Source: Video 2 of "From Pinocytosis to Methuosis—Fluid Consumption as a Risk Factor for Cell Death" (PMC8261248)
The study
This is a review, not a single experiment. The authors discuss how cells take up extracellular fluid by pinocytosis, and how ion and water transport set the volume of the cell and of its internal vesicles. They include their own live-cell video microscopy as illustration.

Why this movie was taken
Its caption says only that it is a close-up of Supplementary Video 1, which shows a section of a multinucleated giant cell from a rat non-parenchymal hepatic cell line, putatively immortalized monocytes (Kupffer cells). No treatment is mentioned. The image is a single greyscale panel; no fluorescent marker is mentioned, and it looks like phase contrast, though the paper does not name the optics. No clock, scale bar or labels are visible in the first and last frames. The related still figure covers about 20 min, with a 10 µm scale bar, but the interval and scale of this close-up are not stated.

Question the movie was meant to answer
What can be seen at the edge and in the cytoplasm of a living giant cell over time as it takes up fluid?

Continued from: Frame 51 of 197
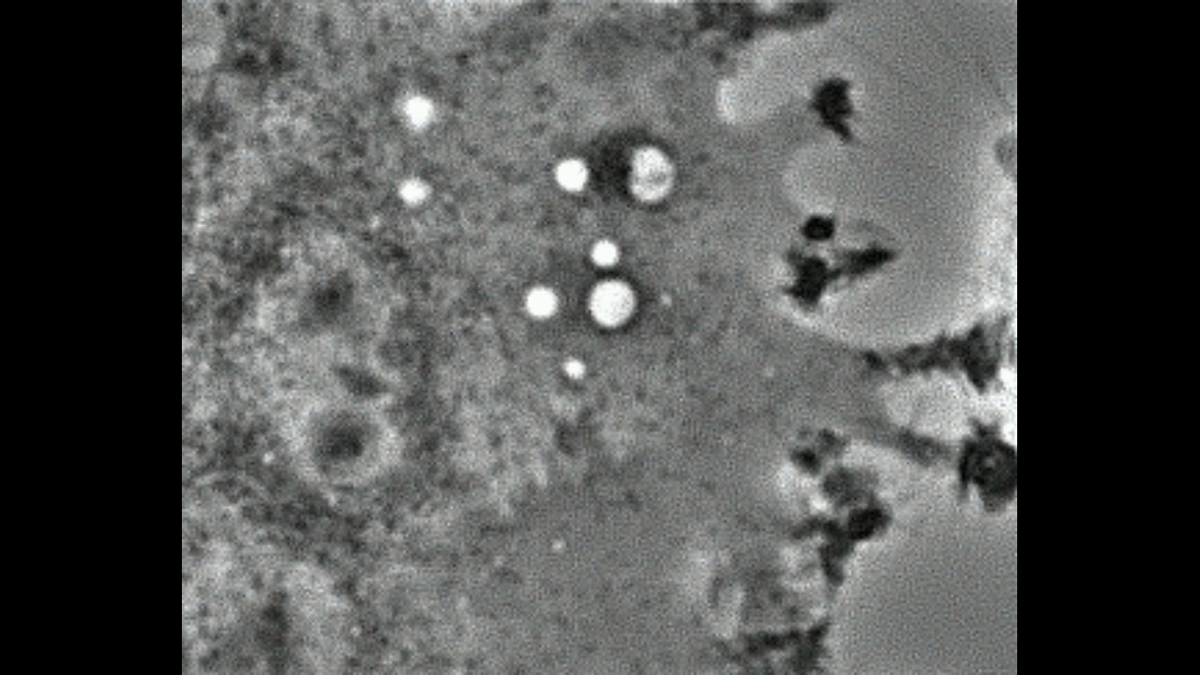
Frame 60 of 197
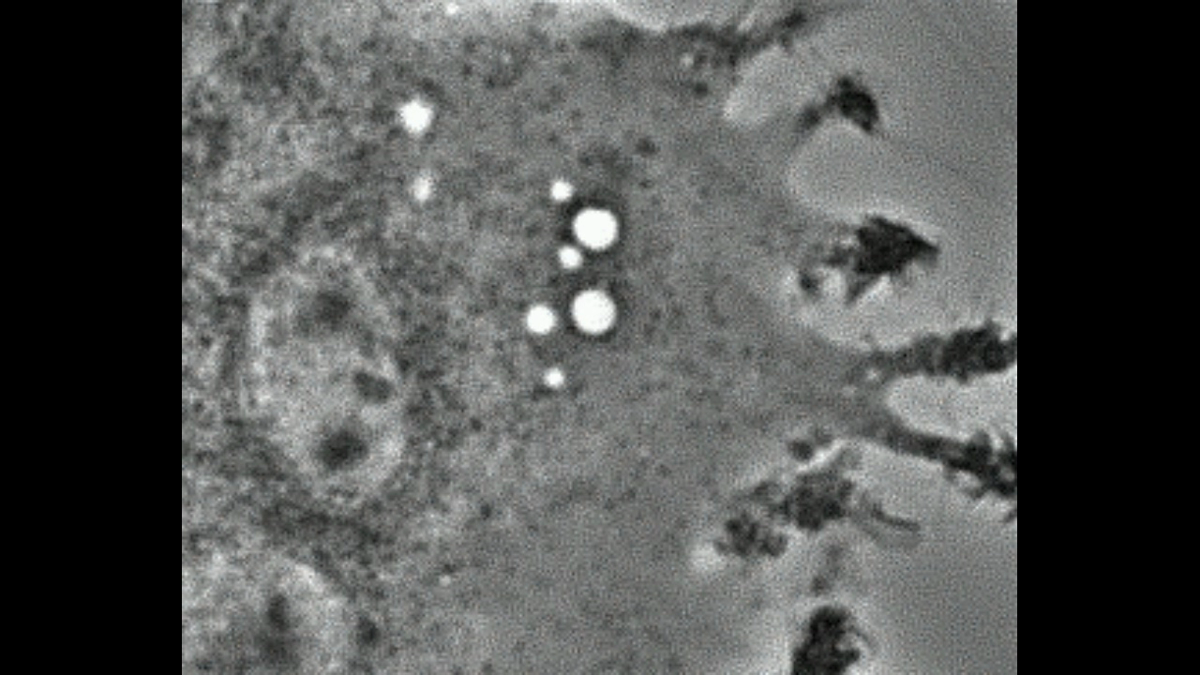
This part of the giant cell moves from swallowing to processing. No new dorsal ruffle rises in view, although one stands on the upper surface just beyond this field. The dense remnant between the two newest vacuoles thins and then almost disappears, as expected if actin disassembles after sealing. The larger new vacuole loses its grey band and becomes a smooth sphere while moving inward over two steps. That fits either an overlying fold clearing or two compartments fusing, but the vacuole did not enlarge, so the first is simpler.

Its smaller partner shrinks clearly while staying sharp, from about 1.8 to 1.1 µm, as does the small vacuole now lying between the two largest. Efflux of ions, with water following, probably explains this, and budding of membrane tubules could contribute. Size alone does not set the pace: the largest older vacuole changes little, but so does the smallest one, so each vacuole probably reaches its ion-losing stage separately. The vacuoles crowd together without any visible fusion.

At the margin, compact knobs reopen into spiky folds, and a pale veil collapses into straight, crossing spikes, then a tangled clump. The edge keeps ruffling while earlier fluid is processed.

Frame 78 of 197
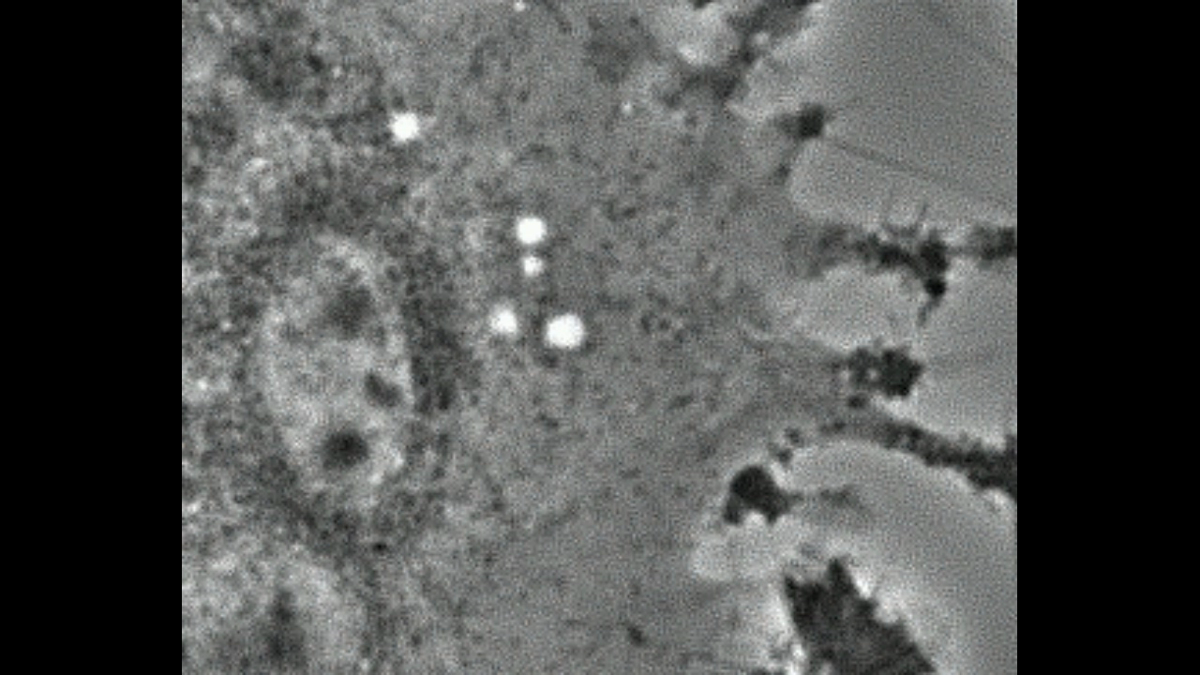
The giant cell concentrates its swallowed fluid while carrying it toward the nucleus. One of the two largest vacuoles, probably the newer, loses about a third of its diameter, mostly early in the interval, and so roughly 70% of its volume if spherical. Its large neighbour shrinks more steadily and less, by about a sixth to a fifth of its diameter. Both stay bright and fairly sharp, so defocus alone is unlikely; ion efflux followed by water, with some membrane tubulation, is probable. In mouse macrophages such shrinkage needs sodium to leave through two-pore channels and chloride through the proton-activated channel ASOR (PMC9203271). The uneven pace, with a small neighbour barely changing, suggests that each vacuole's transport matures separately.

The two smallest outer vacuoles and one deeper body fade from view, by shrinkage or leaving focus. No fusion is visible, and no new vacuole clearly forms.

The margin still remodels without visible closure. One process shortens, and a fold withdraws to a knob beside a fine line over the medium, probably a retraction fibre. Tangled folds condense late into a smooth lump, while a thick, haloed spiky mass enlarges nearby.

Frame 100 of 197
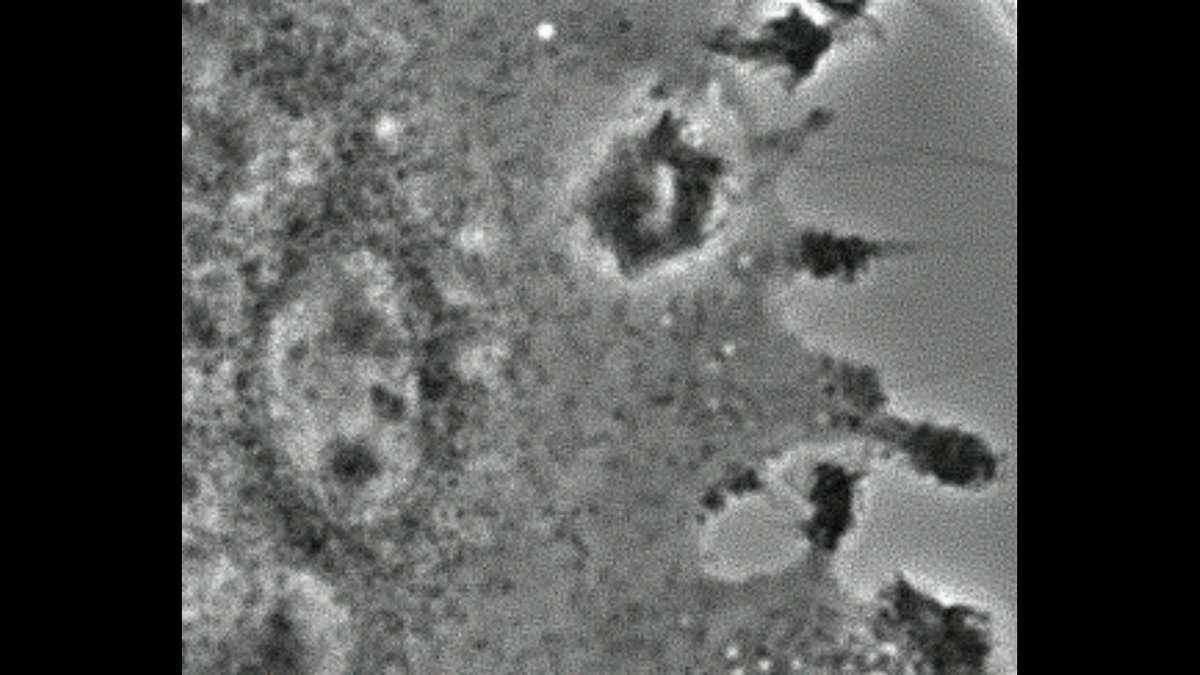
The giant cell has almost finished processing its earlier vacuoles here and is starting another round of uptake. Near the larger nucleus, the lower large vacuole shrinks first and the upper one follows, until only faint pale traces remain. Because the nucleus and a small bright body elsewhere stay sharp, general focus drift is unlikely; loss of ions and water, with membrane tubulation, probably emptied them. Two vacuoles come close together before one disappears, so fusion is possible but not resolved. This disappearance further favours fluid over lipid.

On the upper surface, a small dark patch becomes a broad, haloed ruffle around a bright cleft in one step, repeating the earlier dorsal pattern. Actin assembly probably drives this rise, but no closure is visible yet. Just before it, a nearby marginal fold thickens around a bright, curved cleft and then falls apart into thin loops without leaving a vacuole, so a cup-like shape does not ensure uptake.

Elsewhere at the margin, two long processes shorten, one leaving a thin probable retraction fibre. A fold rising across one inlet narrows its mouth without a proven seal. Small bright spots appear behind the shrinking thick ruffle mass, possibly new macropinosomes.

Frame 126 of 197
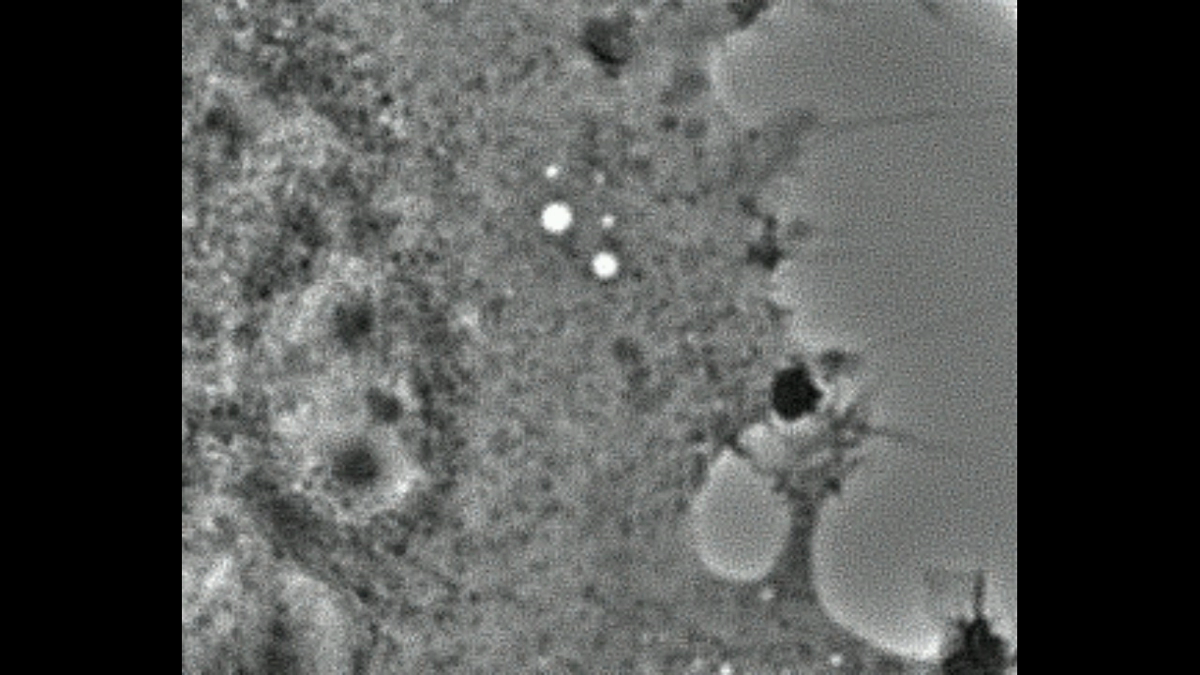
The giant cell completes another round of dorsal uptake and starts concentrating the fluid straight away. The broad ruffle collapses in one step to a dense patch with a large, bright vacuole beside it. A pale chamber ringed by dense material then appears within the patch. As the patch dissolves, a second bright vacuole stands nearby, probably that chamber after sealing and losing its actin-rich surround. One ruffle thus seems to yield macropinosomes in sequence, although closure itself is still not captured.

The first vacuole briefly holds its size, about 2.2 µm, then loses about 40% of its diameter in two steps, close to 80% of its volume if spherical, before steadying. Ion efflux followed by water fits this, perhaps with membrane tubulation.

At the margin, processes shorten into knobs, leaving thin probable retraction fibres. A cluster of small bright spots persists behind the thick ruffle mass as that mass shrinks, which favours small macropinosomes made at the edge over gaps between folds. Cytoplasm now bridges the narrowed inlet, which becomes an oval but keeps the medium's grey instead of turning bright like the vacuoles. It may be a gap through the thin cell sheet rather than a giant macropinosome.

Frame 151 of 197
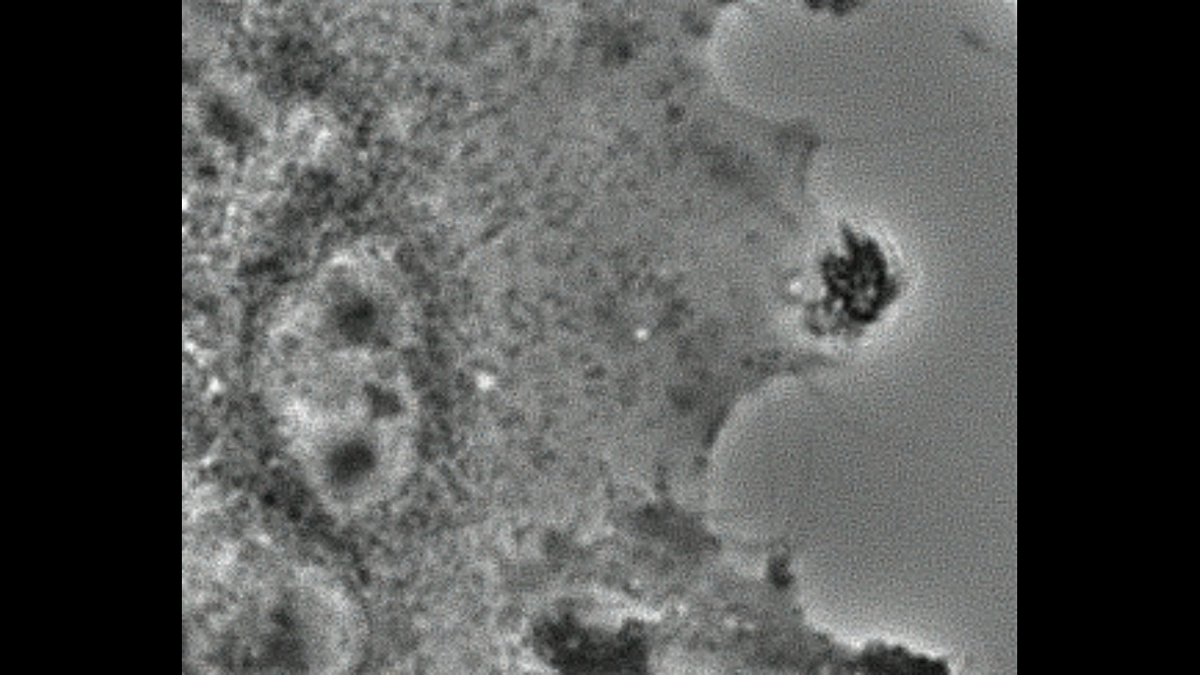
The giant cell delivers its latest macropinosomes to the perinuclear cytoplasm, where they lose their fluid. The two largest first move inward while still sharp and bright, then dim and blur as they near the larger nucleus. The lower one shrinks to a speck, while the upper becomes mottled and then vanishes among the organelles. The nucleoli stay sharp, so ion and water efflux, tubulation or fusion with lysosomes is likelier than defocus alone, although no fusion is seen.

The oval inlet was indeed a gap rather than a macropinosome: its cytoplasmic bridge breaks, withdraws over several steps through thin strands to a small knob, and leaves an open bay. The cell had bridged medium without swallowing it.

Meanwhile, ruffling shifts. A neighbouring knob dwindles as small marginal folds grow into a thick, haloed ruffle that spreads, then compacts around pale chambers. A small bright spot behind it may be a new macropinosome, but closure is unproven. One dorsal fold comes and goes; another enlarges elsewhere, probably reflecting local actin cycles.

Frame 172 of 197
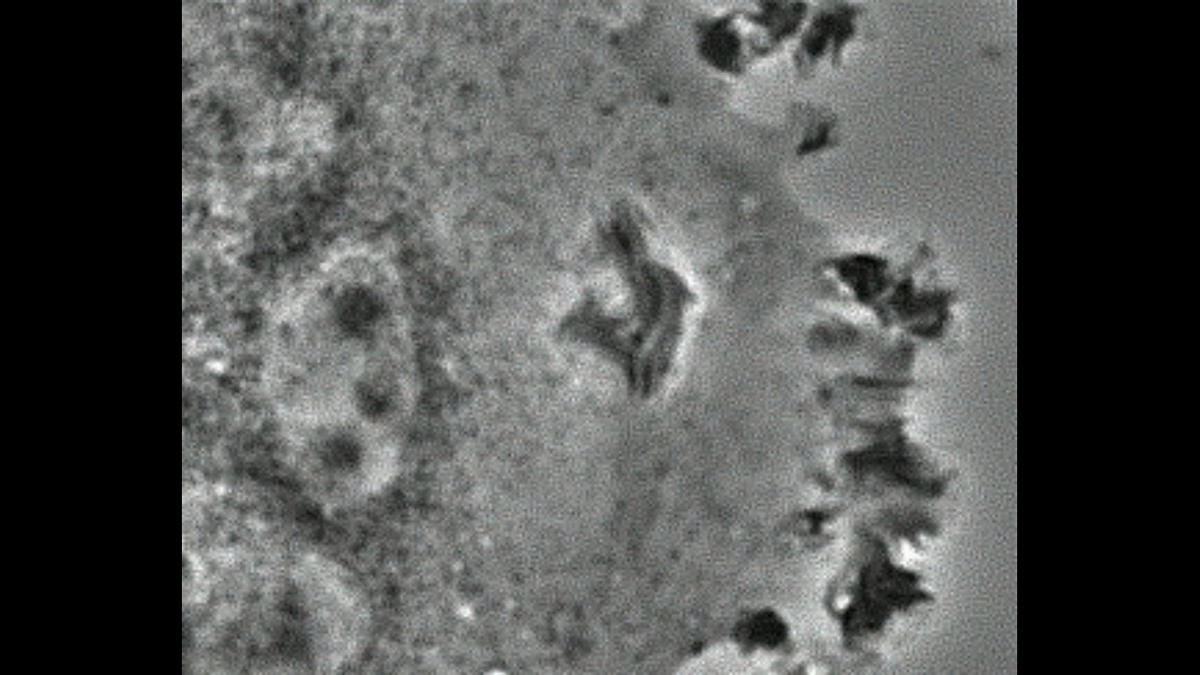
The giant cell shifts from retracting to advancing, refilling the bay left by the broken bridge. A thin veil enters the bay, then a sheet pushes outward with spiky folds at its front, until a nearly continuous ruffling band joins the existing marginal ruffle. Branched actin assembly and new adhesion probably drive this spreading; the bay is replaced by cell rather than swallowed as fluid. The neighbouring bay also partly fills behind new ruffles.

The suspected macropinosome behind the marginal ruffle is now more convincing: it persists and moves inward, and a second bright spot appears where a pale chamber had lain beside the ruffle. By the end only one faint spot remains, probably through shrinkage, though fusion is possible. Deeper in, the enlarged dorsal fold collapses, leaving a small bright vacuole that drifts inward and dims.

Behind the advancing sheet, a faint ridge persists; a small dark fold rises near its upper end and becomes a broad, multi-layered dorsal ruffle in the last step, not yet closed.

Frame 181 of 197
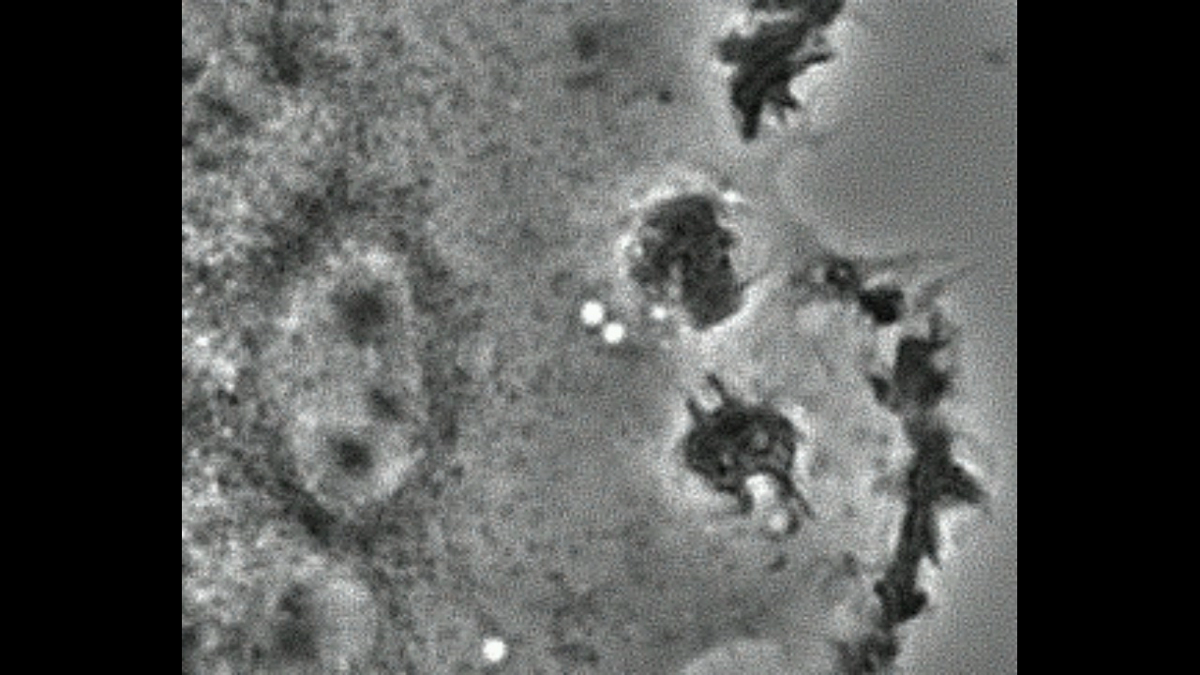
The giant cell takes up fluid from its new dorsal ruffle while that ruffle is still active, and begins another beside it. The layered fold first spreads into a broad, haloed sheet with two touching bright spots at its nuclear side. In the next step the sheet contracts toward the margin into a compact patch, leaving two sharp, round vacuoles behind, with a smaller one nearer the patch. Their early appearance suggests that parts of one ruffle seal before the whole collapses, although closure is again unseen. The two large vacuoles stay separate, so contact does not ensure fusion.

Nearer the margin, a few small dark spikes grow into a spiked dorsal ruffle holding pale chambers and an open-looking cup, probably as actin assembles at a fresh site.

The marginal band pushes slightly outward and thins into a more continuous line of spiky folds, extending the advance. Deeper in, an older small bright spot disappears, while another vacuole enters from outside the field.

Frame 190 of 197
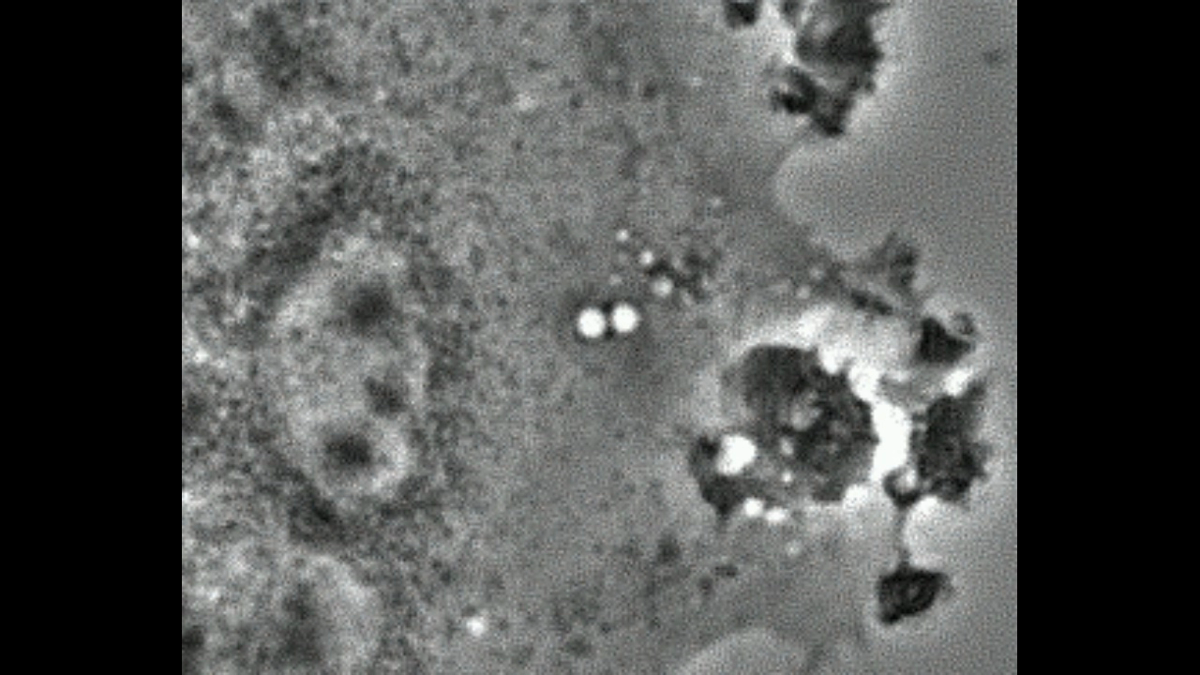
The giant cell finishes one round of dorsal uptake while folding up much more membrane in the next. As the upper ruffle contracts and then breaks down to dark granules and small bright spots, the two touching vacuoles beside it give way to a single, slightly larger one. This is the best hint of fusion so far, although one could instead have moved apart and swelled. A second large vacuole appears nearer the patch, grown from the small one there or newly released, then moves inward against the first. The small spots are probably minor macropinosomes.

The spiked ruffle first narrows around pale chambers, then expands abruptly into a thick mass holding one large bright compartment and several small ones, not yet shown to be sealed. The intense brightness toward the margin is largely phase halo.

The advance meanwhile reverses locally: the marginal band thickens into clumps and its far end withdraws to a knob on a thin strand, re-exposing medium. Contraction and lost adhesion probably drive this. The deeper vacuole shrinks and dims, probably losing fluid.

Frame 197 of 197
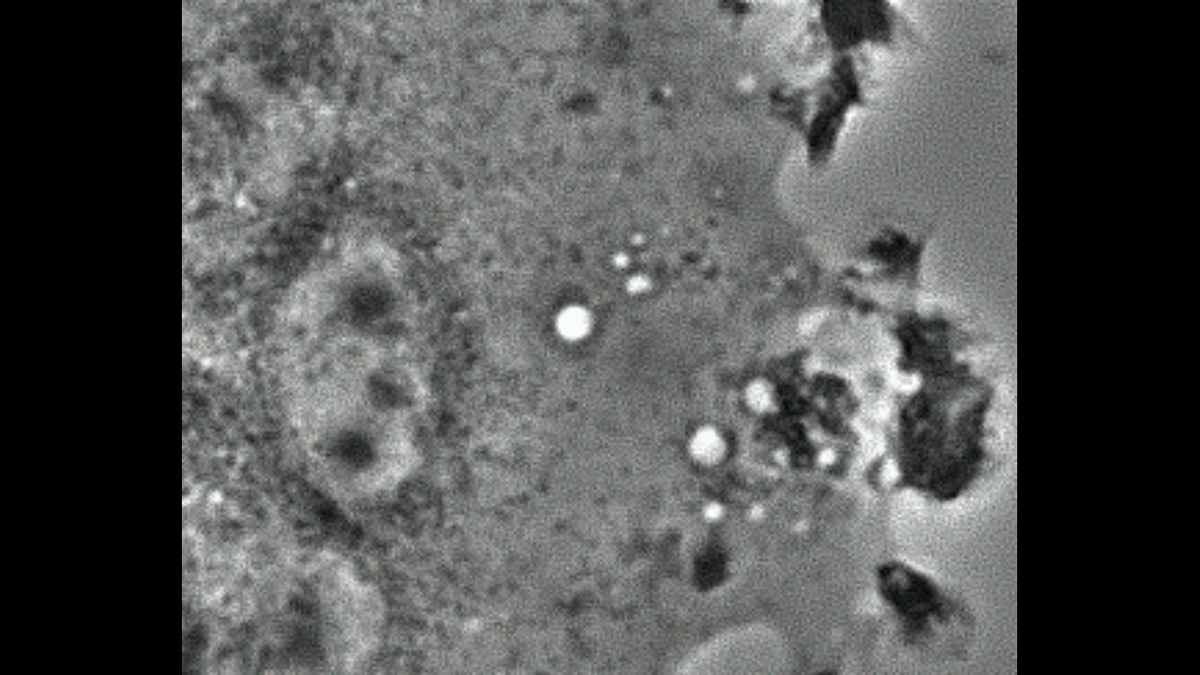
The giant cell swallows medium through its spiked dorsal ruffle and, deeper in, probably fuses two earlier macropinosomes. The thick mass breaks down in one step to a patchy network of dense strands. Its large bright compartment now stands outside as a smooth, round vacuole, joined by a second at the patch's nuclear side and several small ones, so it was most likely sealed before or during the collapse. Halo around the mass fades as its membrane and actin thin out.

Nearer the nucleus, the two touching vacuoles, each about 1.4 to 1.6 µm across, give way to one about a third wider. Merging two equal spheres without losing fluid would give about a quarter, which is close given how blur affects such small bodies. This is the strongest evidence for fusion so far, although the merger itself was missed. The older ruffle's granules mostly disperse, leaving small vacuoles.

The margin meanwhile thickens into a broad, dense fold, while the knob's strand breaks or withdraws. A new dark patch near the fresh vacuoles may be the next dorsal ruffle, so uptake and processing continue side by side to the end.

